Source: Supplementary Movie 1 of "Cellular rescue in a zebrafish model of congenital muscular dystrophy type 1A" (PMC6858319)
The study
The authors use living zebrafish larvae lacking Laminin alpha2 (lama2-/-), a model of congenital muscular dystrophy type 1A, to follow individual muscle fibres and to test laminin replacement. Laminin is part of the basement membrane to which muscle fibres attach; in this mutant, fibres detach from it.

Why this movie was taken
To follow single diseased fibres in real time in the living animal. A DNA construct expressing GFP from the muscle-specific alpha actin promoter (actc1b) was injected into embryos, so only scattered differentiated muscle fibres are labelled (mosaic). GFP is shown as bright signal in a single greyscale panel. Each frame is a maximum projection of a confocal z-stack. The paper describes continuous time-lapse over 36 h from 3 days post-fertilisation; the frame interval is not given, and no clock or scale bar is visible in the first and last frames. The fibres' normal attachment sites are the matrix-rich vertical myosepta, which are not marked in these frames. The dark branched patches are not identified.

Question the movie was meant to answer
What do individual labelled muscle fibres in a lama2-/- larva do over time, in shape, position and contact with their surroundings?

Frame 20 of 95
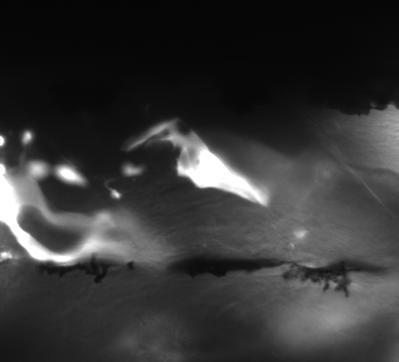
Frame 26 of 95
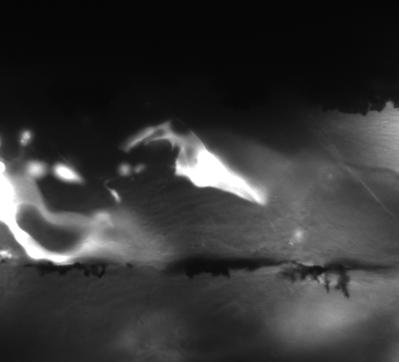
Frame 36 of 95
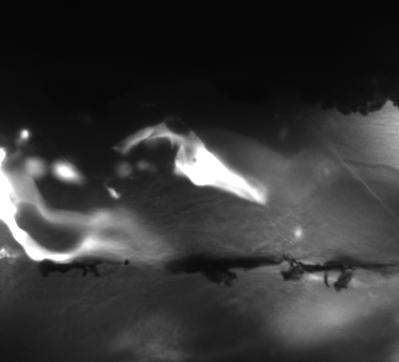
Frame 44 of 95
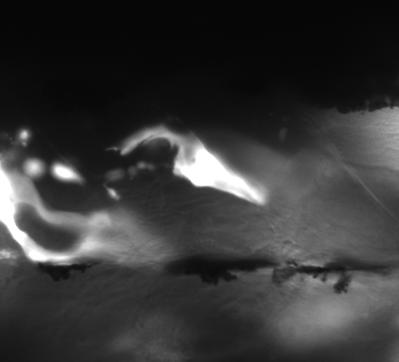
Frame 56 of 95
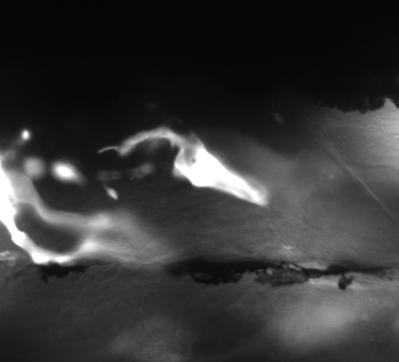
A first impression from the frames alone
A deformed fibre re-extends its weak end in two stages: a thick front first, then a thin filament beyond a fixed shoulder. Seen: until about frame 41 the blunt, GFP-filled end itself moves away from the body and brightens. A fine process emerges beside it at about frames 31-38 and shows clearly at 41-49. After that the step in width stays nearly in place relative to the dense body while only the filament lengthens. Simple unfolding of slack does not predict this change of mode. Known: developing zebrafish muscle cells elongate toward segment boundaries with dynamic ends, and membrane tethers pulled from a larger reservoir leave a fixed shoulder. Inference: a fibre lacking Laminin alpha2 may keep or regain an elongation programme after detaching, or an adhesion may be pulling a tether from it. Either way, the detached end may not be only a passive casualty.

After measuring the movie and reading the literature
A detached muscle fibre regrows its free end
In one living fish with muscular dystrophy, one detached muscle fibre first advanced and filled a thick free end, then sent a thin process out from beside that end until it stopped near where its attachment site is drawn in the paper.

Muscle fibres of lama2-/- zebrafish tear away from the myoseptum. Is the torn end passive? First, the limits: this is 1 fibre in 1 larva, the other three movies I opened have no time axis, and no z-stack, actin, membrane or matrix marker is available. Cause, attachment and dependence on the mutation are untested.

What is seen is clear. After drift correction the leading tip advances about 43 px toward the hook. A thick end advances with it and fills with GFP: process signal rises about fourfold by frame 43 while the neck stays level. The thick front then slows, at frame 28 or 33 depending on threshold, while the tip does not slow and at one threshold speeds up. So the change is the thick part ceasing to follow, somewhat earlier than the first reader said. A thin filament from its upper flank lengthens from about 10 to 39 px. The tip pauses at frames 54-66, resumes, and stops at frame 80.

Simple artefacts do not explain this. Three drift references give the same slopes, and reference intensities are stable. Nor does in-plane unfolding: projected arc length doubles, from 43 to 86 px, while arc/chord stays below about 1.06. Movement in depth remains open.

The stop suggests arrival at the septum. Fig. 1a draws the myoseptum where the tip ends, and a line through a stationary fragment, with assumed slopes, comes within 4 px of the tip at frames 80 and 95. Attachment is plausible but not demonstrated.

An active protrusion that partly fills behind its tip is the best explanation (about 60%). Some measurements go against it: thickening is uneven, falling at x=126 and dipping at x=120, the width gain is near resolution, and the shoulder slips back about 4 px. A pulled tether (about 20%) therefore stays alive.

The core is already the source paper's: it reports 'protrusive processes' that re-establish contact, shows this same fibre in Fig. 1a, and counts 17 of 22 surviving traced fibres as reattached. The nearest mechanism is embryonic: zebrafish fast fibres elongate by protrusion extension and filling, then boundary capture (PMC2543113). What is left as new is small: in this one detached fibre the thick end stalls while a flank process continues, pauses and arrests.

Best next test: raw z-stacks first, then F-actin and membrane reporters with a labelled septum, and laser cutting of the filament before and after arrest to look for recoil, in several fibres.

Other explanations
- Membrane tether pulled by an adhesion or an unlabelled cell (about 20%). For: near-fixed shoulder, narrow filament, late slip-back and straightening (RMS 2.5 to 0.7 px), uneven filling. Against: late widening at x=105 and 112, pause and resumption, no labelled puller seen. Not excluded.
- Filament tilting or moving into the stack (about 8%). For: projection hides depth. Against: the tip front moves steadily while ridge y positions at x=112-126 change by only a few px. Needs the z-stacks.
- In-plane unfolding of slack (about 2%). Tested: arc length doubles while arc/chord never exceeds 1.06.
- Fusion or overlap with another GFP-positive cell (about 8%). For: the paper reports hyper-fusion; faint material lies beside the end. Against: the filament joins the flank of the end as soon as it is resolved.
- Drift, gain or focus artefact (about 2%). Against: three drift references give the same slopes, reference intensities are stable, no repeated frames.

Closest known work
- PMC6858319 (opened in passages; the source): same fibre, protrusion and reattachment. Differs: no two-stage description or kinetics in the passages read.
- PMC2543113 (opened in passages; nearest for mechanism): zebrafish fast muscle precursors extend long thin protrusions that later thicken, repeating until boundary capture; laminin is needed for efficient elongation and capture. Same: thin extension, thickening, stop at the boundary. Differs: mononucleate embryonic precursors over tens of minutes, not a detached differentiated lama2-/- fibre over about a day.
- PMC7364686 (opened in passages; review): repeats the source's protrusion and reattachment finding.
- PMC6127725 (abstract only): Drosophila myotube filopodia, suppressed by integrin signalling at attachment.

Left as new: in 1 fibre, the thick end stalls while a flank process continues, pauses and arrests.

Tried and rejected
- First drift script failed, replaced in a check. Tip tracking failed twice because the region missed the process, and the kymograph in a check was placed too high; coordinates were checked in a check.
- A slowing of the tip at the change of shape: not found. The large frame 38-54 slope at threshold 70 is a threshold-crossing jump.
- In-plane unfolding: rejected by arc length.
- Automatic right-septum slope fit failed on outliers; slopes of 1.1-1.45 were assumed instead.
- Small-fragment drift reference was unstable and not used.

